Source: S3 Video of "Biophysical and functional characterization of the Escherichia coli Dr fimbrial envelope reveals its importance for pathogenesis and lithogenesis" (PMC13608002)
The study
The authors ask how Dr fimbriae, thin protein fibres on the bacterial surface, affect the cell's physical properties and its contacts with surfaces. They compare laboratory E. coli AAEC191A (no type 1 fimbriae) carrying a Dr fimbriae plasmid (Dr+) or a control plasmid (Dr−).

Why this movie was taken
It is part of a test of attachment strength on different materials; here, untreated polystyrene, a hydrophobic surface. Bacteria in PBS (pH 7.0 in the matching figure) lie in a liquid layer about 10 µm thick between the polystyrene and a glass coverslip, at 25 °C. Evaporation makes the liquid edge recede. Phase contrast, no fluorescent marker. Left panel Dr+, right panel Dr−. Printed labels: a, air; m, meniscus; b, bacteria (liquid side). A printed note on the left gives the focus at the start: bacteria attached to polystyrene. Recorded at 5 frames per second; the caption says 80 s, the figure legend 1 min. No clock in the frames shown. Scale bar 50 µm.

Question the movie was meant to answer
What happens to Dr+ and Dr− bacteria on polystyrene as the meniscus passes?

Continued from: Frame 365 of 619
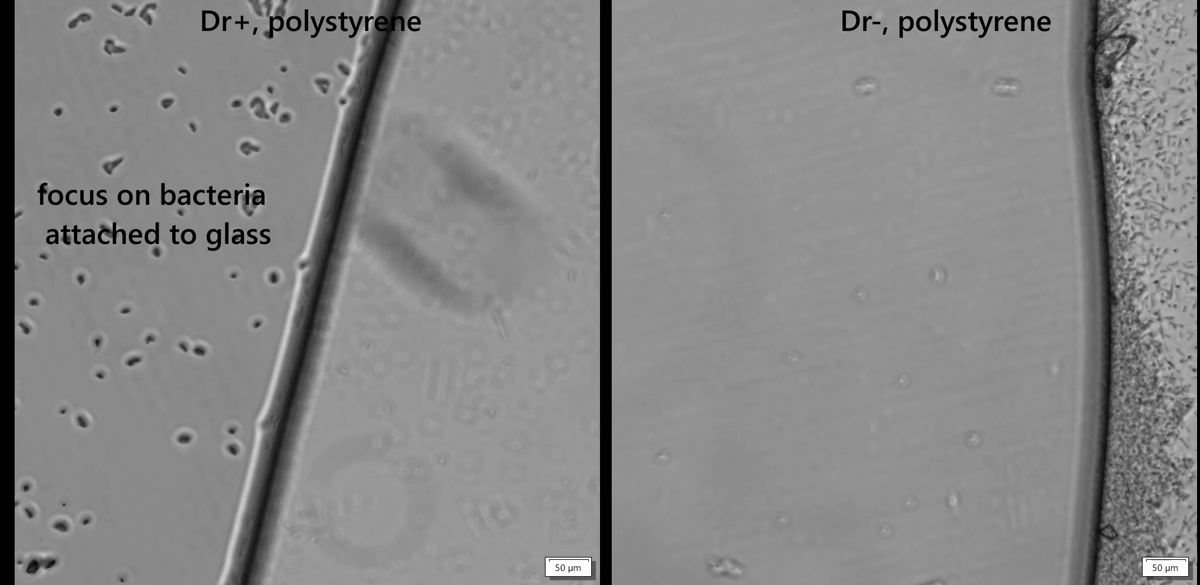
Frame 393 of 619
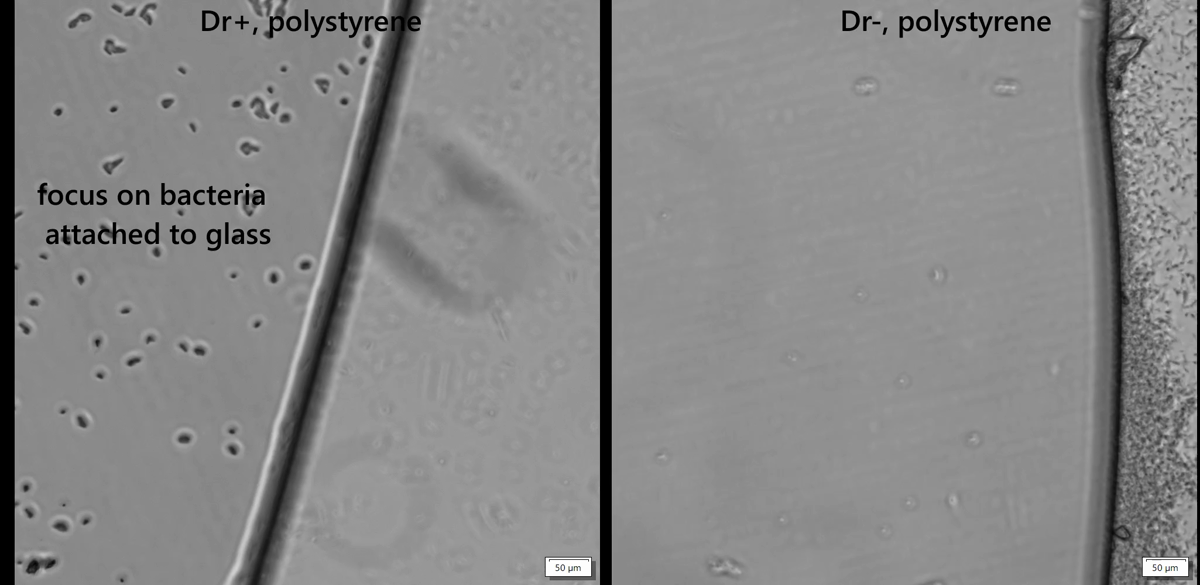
The Dr+ cells on glass again hold as the PBS edge withdraws, here by about half a scale bar. The bump midway along the border resolves into a compact dark body beside one exposed earlier, and it stays where the liquid let go. More dark bodies come clear near the top. The lower bump instead smooths away and leaves no body, so I was too quick to read it as a retained cell: the line may have caught briefly on the surface, or a cell there may have been carried off. Beside the exposed pair, one faint, blurred ring emerges from the border and stays. It is out of the glass focus, so it could be a cell left on polystyrene, though no cell seen on the plastic earlier occupied that exact spot. It is the only such ring, while blurred cells in the PBS keep their places.

The Dr− edge moves more slowly, roughly a third of a scale bar, taking its crowd, clump and loop-shaped particle along. One small bright body begins to emerge in its upper border and stays put, probably another rare retained cell or group, on an undetermined surface. The rest of the newly dried strip is bare.

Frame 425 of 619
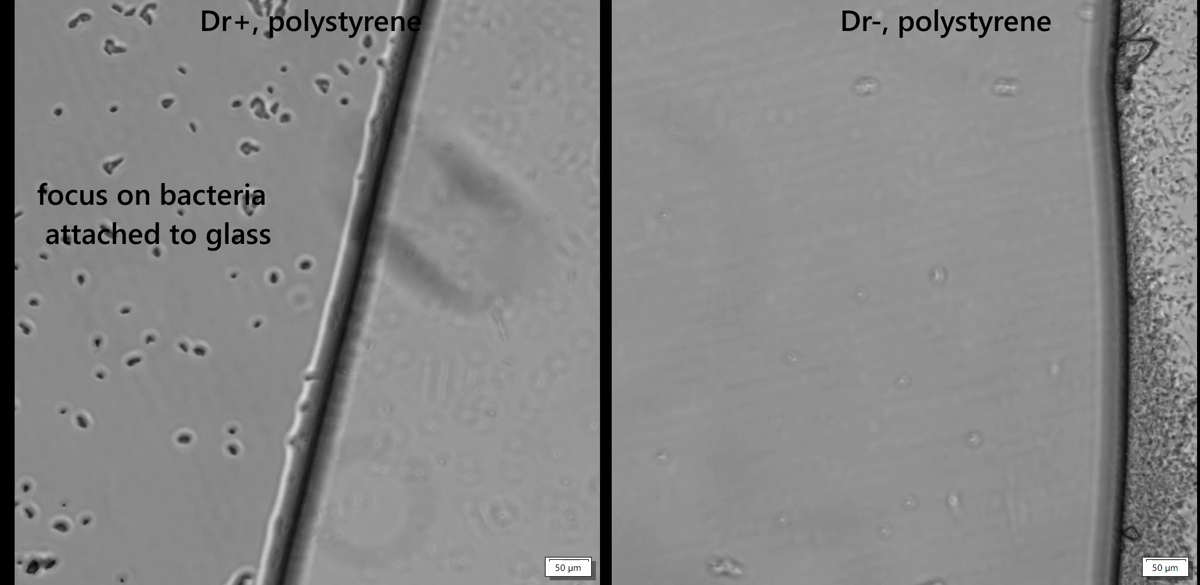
The receding PBS edge is reaching another group of Dr+ cells, probably on glass in this focus, and it distorts around them. The edge withdraws a little over half a scale bar at its lower end and less at the top. Three projections form along its lower half and stay in place while the line between them retreats, lengthening into short necks. This suggests that firmly held cells or small groups pin the liquid locally until it can let go. None has separated yet, so their retention is unproven, and an earlier bump vanished. Small dark bodies also come clear near the top, and older ones stay fixed.

The faint, blurred ring persists on the dried side beside an exposed pair. It may be a cell retained on polystyrene, but the edge has crossed many blurred cells in the PBS and left no second ring, so such survival would be an exception to removal from the plastic.

The Dr− edge creeps only about a fifth of a scale bar, carrying its crowd, clump and loop-shaped particle. The bright body in its upper border stays put, and the newly dried strip is otherwise bare.

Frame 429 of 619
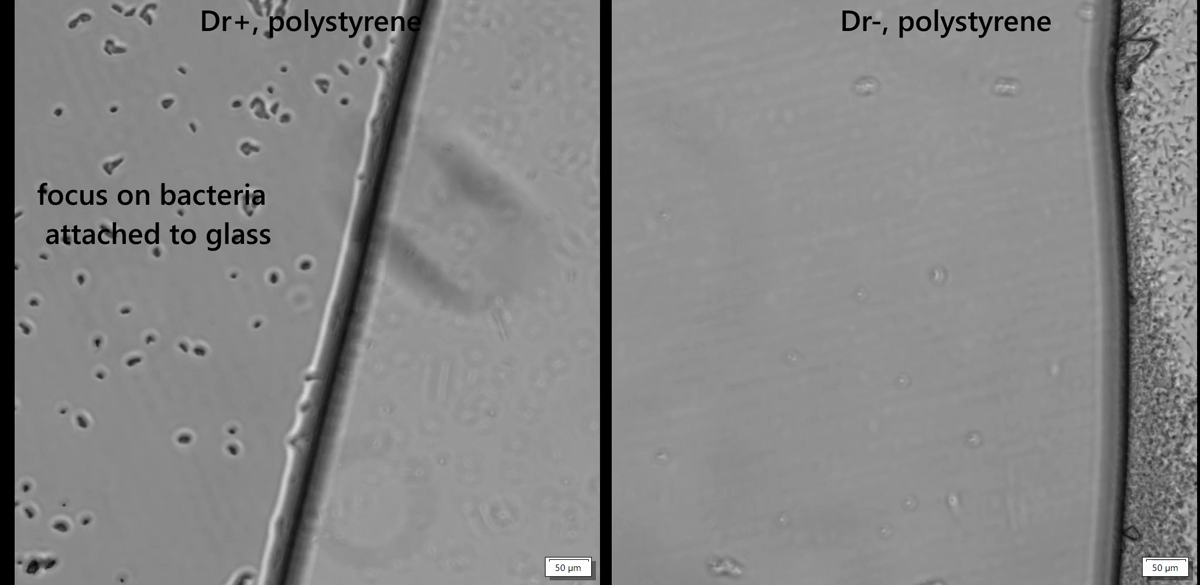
The Dr+ cells on glass have not visibly changed over this interval, probably well under a second, and the three projections in the lower half of the edge are still joined to the PBS. The line creeps at most slightly, and the projections hold their places. This is compatible with firmly held cells or small groups pinning the liquid, but none has been released, so the test of their grip is unfinished. The exposed cells and the faint blurred ring stay fixed, which over so short a time adds little.

The Dr− edge is also nearly still, and the bodies behind it have not moved. The clump against its upper end keeps its open, folded outline and its place on the liquid side, while single cells around it rearrange. With the edge nearly at rest, this says nothing about how firmly the clump is held. The crowded cells below show no clear new loss or retention.

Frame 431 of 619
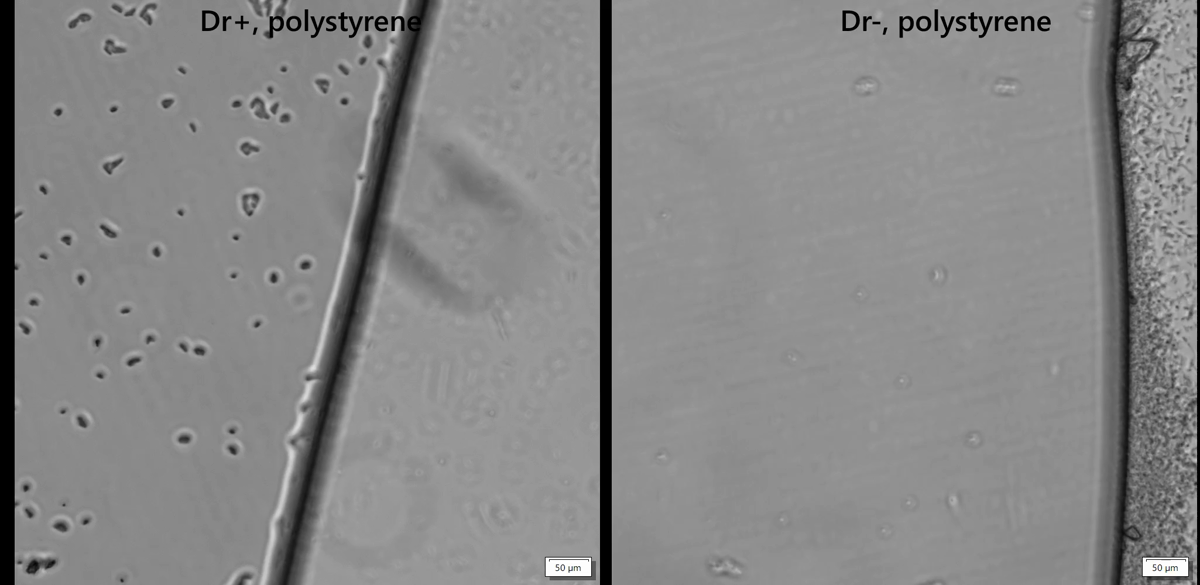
The Dr+ cells have not visibly changed state over this interval, which is probably well under a second. The three projections in the lower half of the edge remain joined to the PBS with the same shapes, so the liquid has not let go of whatever pins it there and the grip of those cells is still untested. The printed note has gone, uncovering several compact dark cells and a triangular group of cell-sized parts. They were hidden rather than newly retained, and they add to the Dr+ bacteria standing on the dried side. These cells remain sharp, so focus is still on the glass. The faint blurred ring, the one candidate for a cell left on polystyrene, is unchanged.

The Dr− edge has not measurably moved, and the bodies behind it stay fixed. The upper clump is unchanged too, still on the liquid side, so this interval does not test its hold.

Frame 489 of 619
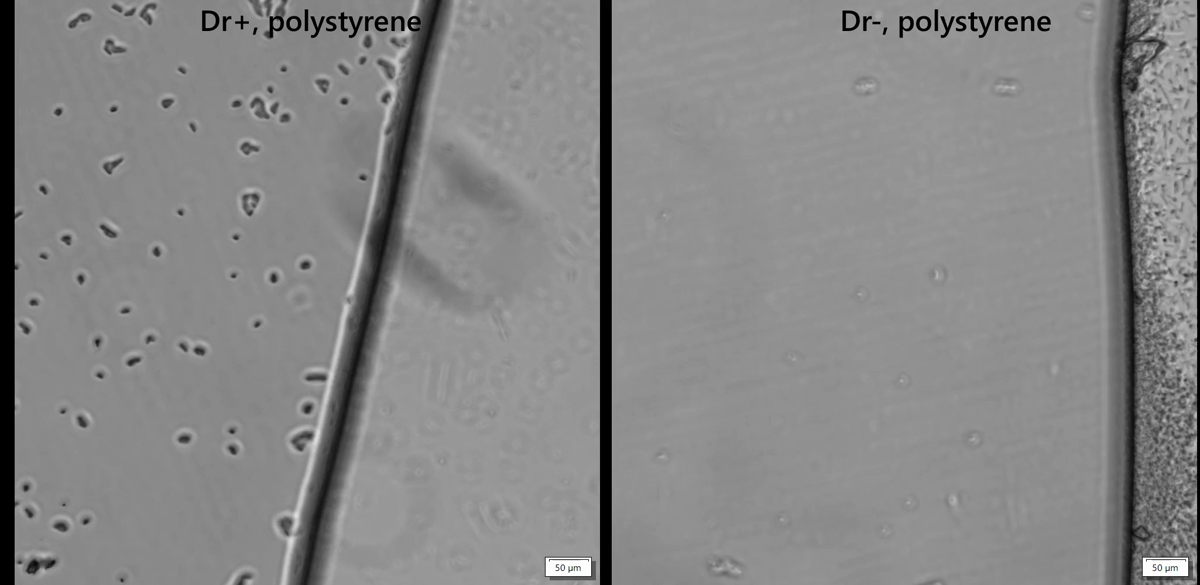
The Dr+ bacteria that were pinning the PBS edge pass the test that was still open: the liquid lets go while they stay put, confirming that the projections marked retained cells. As the edge withdraws steadily by roughly a third to half a scale bar, the middle projection becomes a compact, free-standing body and the one below it a triangular group. An elongated body, perhaps a filamentous cell or several end to end, still touches the border, as does another near the lower end. A small body in the upper border also comes clear, and a new bump forms below it. Focus still favours glass, so this is grip on the coverslip. The faint blurred ring, possibly on polystyrene, persists, with no second one behind the edge.

The Dr− edge barely creeps, so few cells are tested, and no new body is left behind. Its clump keeps its rough triangular outline and, like the small loop-shaped particle, shifts slightly with the edge, as expected for loosely held material.

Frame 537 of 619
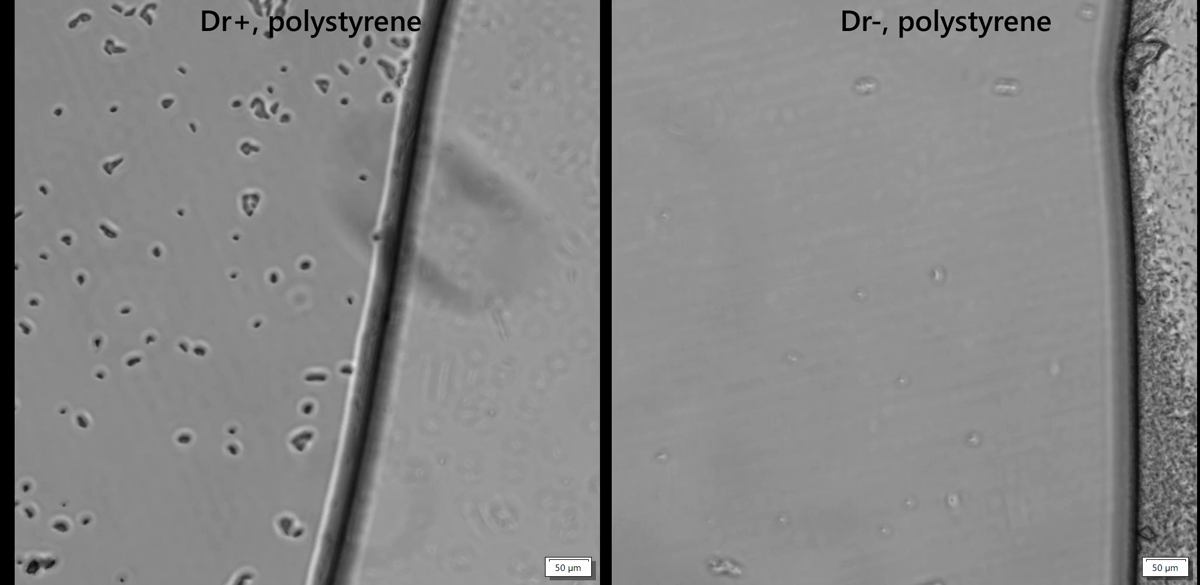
The Dr+ bacteria on the coverslip keep their hold as the PBS edge lets go of more of them. With the edge withdrawing up to about two thirds of a scale bar, most at the lower end, the elongated body and the group near the lower end both come free without shifting, completing their test. The latest bump becomes a small dark body and stays put, so it did mark a retained cell or group. By the printed bar, the elongated body is roughly 20 µm long, too long for a normal *E. coli*, so it is probably a filament or a chain. Two more bodies emerge, one near it and one higher up, and both still touch the edge. The faint blurred ring persists alone, so survival on polystyrene looks rare at most.

The Dr− edge hardly moves and leaves nothing new behind, so this is little test of attachment. Its clump refolds slightly and the loop-shaped particle shifts slightly with the edge, which still fits loosely held material.

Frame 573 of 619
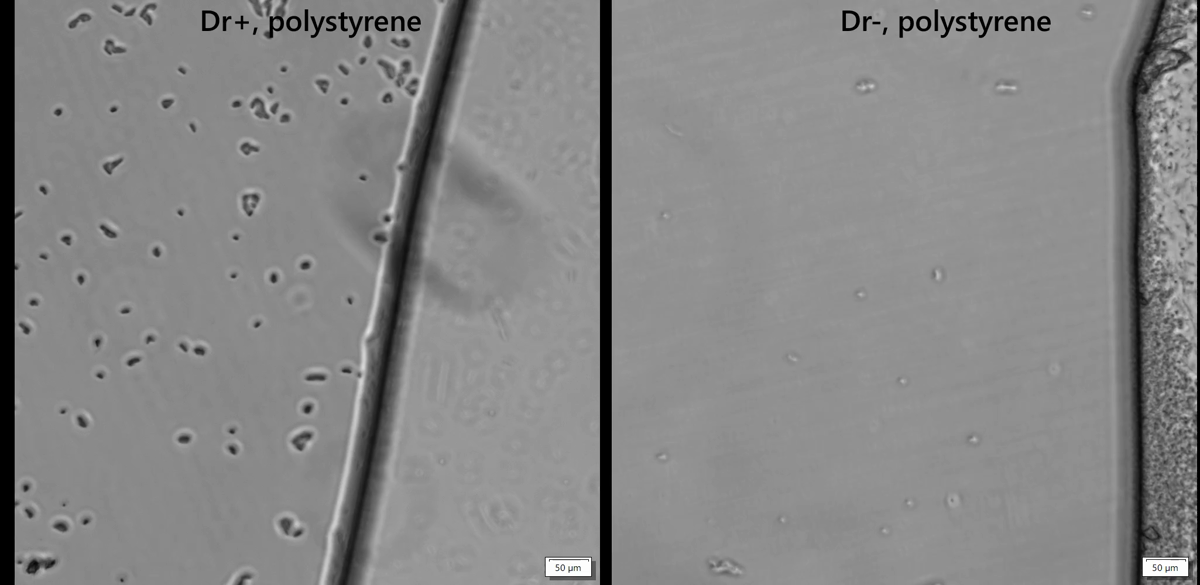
The Dr+ cells on the coverslip again stay where the PBS lets go of them. The edge withdraws by roughly a third of a scale bar, and the small body midway along it comes almost free, with a second emerging just above it without shifting. More of the upper cluster clears the border, fitting grip by aggregates as well as single cells. New bumps form along the border, probably further held cells, but their test is unfinished. The faint blurred ring persists with no new counterpart, so survival on polystyrene still looks rare at most.

The Dr− edge retreats mainly at the top, bending sharply near the clump's lower end while the rest barely creeps. The clump stretches out and shifts with the liquid, fitting a loose aggregate pulled along rather than a surface-bound one. The newly dried upper strip shows no new body. As focus changes, most older bodies sharpen in place, but two turn from bright spots into wider rings. They are all still attached, but at two depths, so probably not all on the same surface.

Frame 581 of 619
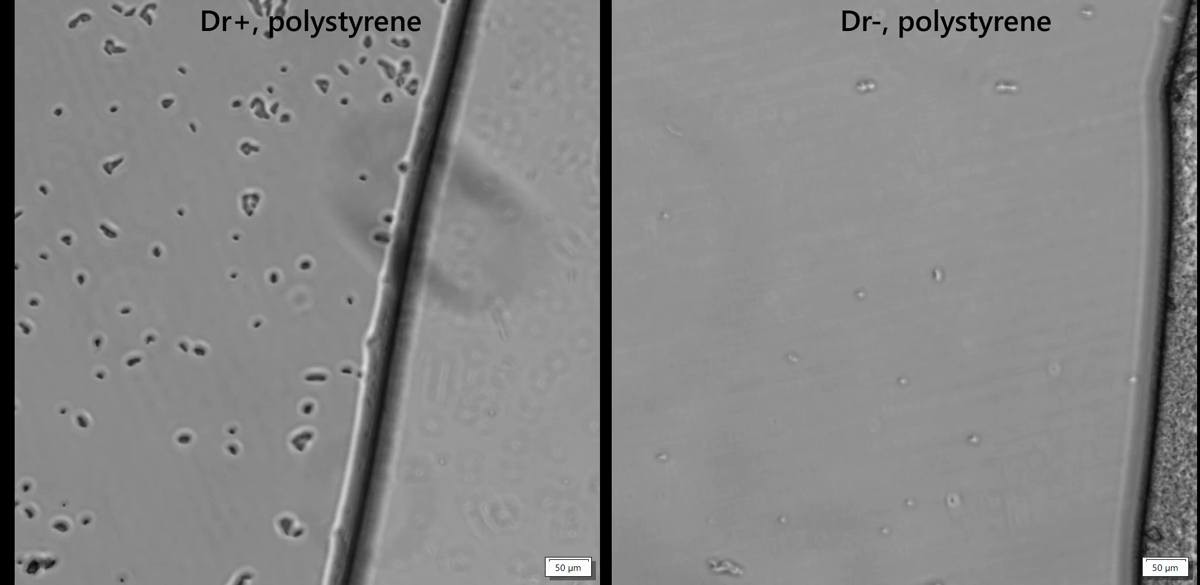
The retreating Dr− edge is again gathering its cells, now quickly. It moves roughly half to three quarters of a scale bar along its upper and middle parts within about one second. The upper stretch jumps first and the middle follows, while the lower end barely moves, as if a release of the contact line were spreading downward. The PBS beside the upper edge changes from sparsely populated to crowded, and a small dark body at the border travels along with it. Loosely held cells are probably swept up and concentrated, although flow along the edge could also bring some in. The clump is pressed along the border, still on the liquid side. Two bright bodies appear on the air-side border, one at the top and one lower down, possibly rare retained cells whose test is unfinished; the newly dried strip is otherwise nearly bare.

The Dr+ edge barely creeps. A bump in its upper half sharpens into a small dark body without shifting, which fits continued grip on glass but tests few cells.

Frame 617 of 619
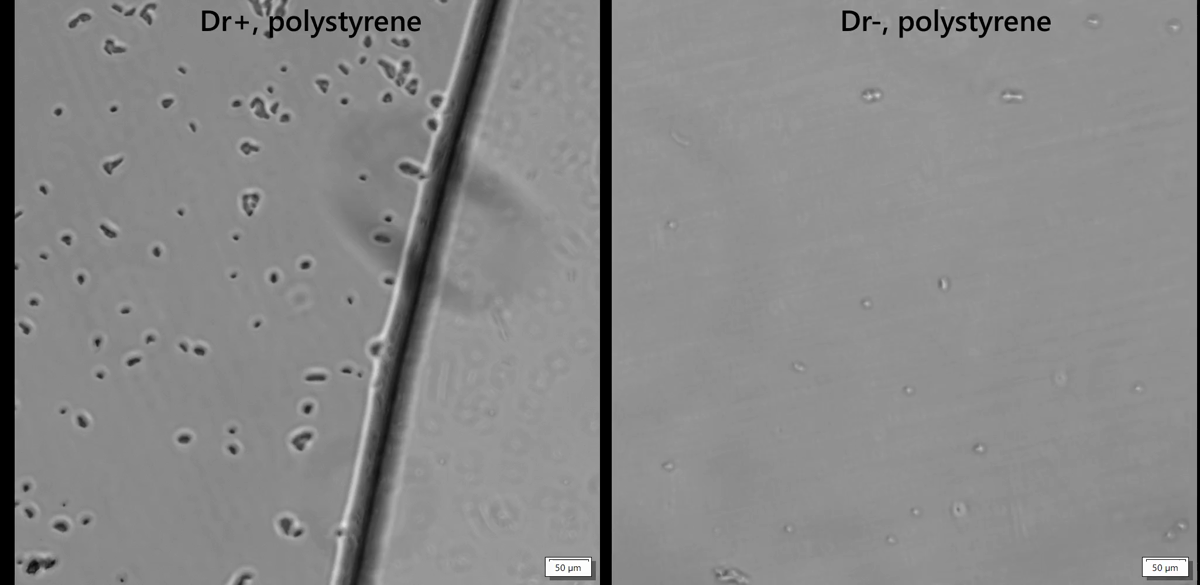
The Dr− liquid edge sweeps out of view, taking its crowd and the long-lived clump with it, so most of these cells never held firmly enough to resist the moving PBS. A few do resist: the bright body from the border stands free without shifting, and small bodies near the lower end and one at the top also stay after the liquid leaves. Later, all remaining bodies shift together, so the field moved rather than the cells.

The Dr+ edge withdraws about half a scale bar at the top and less below. The small dark body in its upper border proves to be one end of an elongated body, almost free; two compact bodies emerge above it, and two lower down come clear. This adds to the evidence for firm grip on glass.

On polystyrene, Dr+ cells were attached in the liquid, yet the strip dried while the plastic was in focus carried no sharp cells, and only one faint ring persists now among the many bodies on glass. Capillary removal from plastic is therefore the most probable outcome, although the dark edge hides the moment of detachment.

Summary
*E. coli* cells sit in a thin PBS film between polystyrene and glass. As evaporation pulls the meniscus back, capillary force tests each contact. Times are approximate: the file plays at about 7.5 frames per second (5 recorded frames, every third one repeated), so 619 frames last about 82 s, close to the caption's 80 s.

From frame 1 to 239 (0–32 s), focused on plastic, Dr+ cells in PBS kept their positions and orientations, so they were attached. Behind the edge stood only ringed, out-of-focus bodies. Dr− cells rearranged within about half a second, and a dense band travelled with the meniscus.

By frames 293–311 (39–41 s) focus had moved to glass, and the Dr+ rings sharpened into fixed cells and groups. Up to frame 617 (82 s), more came free without shifting, several after briefly pinning the liquid (frames 425–537, 57–72 s). The Dr− edge slowed, then jumped after frame 573 (76 s) and left the view by frame 599 (80 s), leaving only a few fixed bodies.

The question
The movie answers most of it. Dr+ cells attach to polystyrene but most probably do not survive the meniscus; those on glass do. In frames 1–239 the plastic was in focus: sharp cells lie ahead of the edge, but none stands on the dried strip, including where at least seven lay in frame 1. The bodies behind do not sit where those cells were, and frames 293–311 place them on glass. By frame 431 the edge had crossed more than 50 of the frame-1 cells, and only one faint ring marks a possible survivor, about 17 µm from the nearest cell seen on the plastic. In the paper's companion movie on glass (S2), many Dr+ cells out of the focal plane remain visible as rings behind the edge, so survivors here should have shown. The dark edge hides detachment itself.

Most Dr− cells were loose and carried away (frames 1, 239, 365, 617). Cell density and edge speed differed, so retention rates cannot be compared directly.

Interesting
1. Dr+ cells stay still on plastic in PBS yet apparently fail at the meniscus. Dr fimbriae may form many weak contacts that stop drift but yield to capillary pull; on host receptors, by contrast, Dr+ adherence was almost irreversible under flow [PMC7004390]. Fairly sure of the removal, unsure of the cause. Test: track cells through the edge with both surfaces imaged, and measure detachment force on each material, with and without fimbriae.

2. Dr+ cells and groups on glass pin the liquid into necks before release (frames 425–617). Firm grip and a wettable, fimbriated surface could both contribute, and aggregation may strengthen hold. Sure of the pinning, unsure of the cause. Test: compare single cells with clusters, and measure contact angles on lawns of each strain.

3. A few Dr− bodies stay while nearly all others leave (frames 239–617). When focus shifts (frames 537–573), most sharpen but two turn into rings, so they stand at two depths and probably not all on one surface. They could be a sticky minority, aggregates or debris. Low confidence. Test: membrane-label the cells, identify the surface by z-stack, then recover and regrow the retained cells to see whether stickiness is inherited.

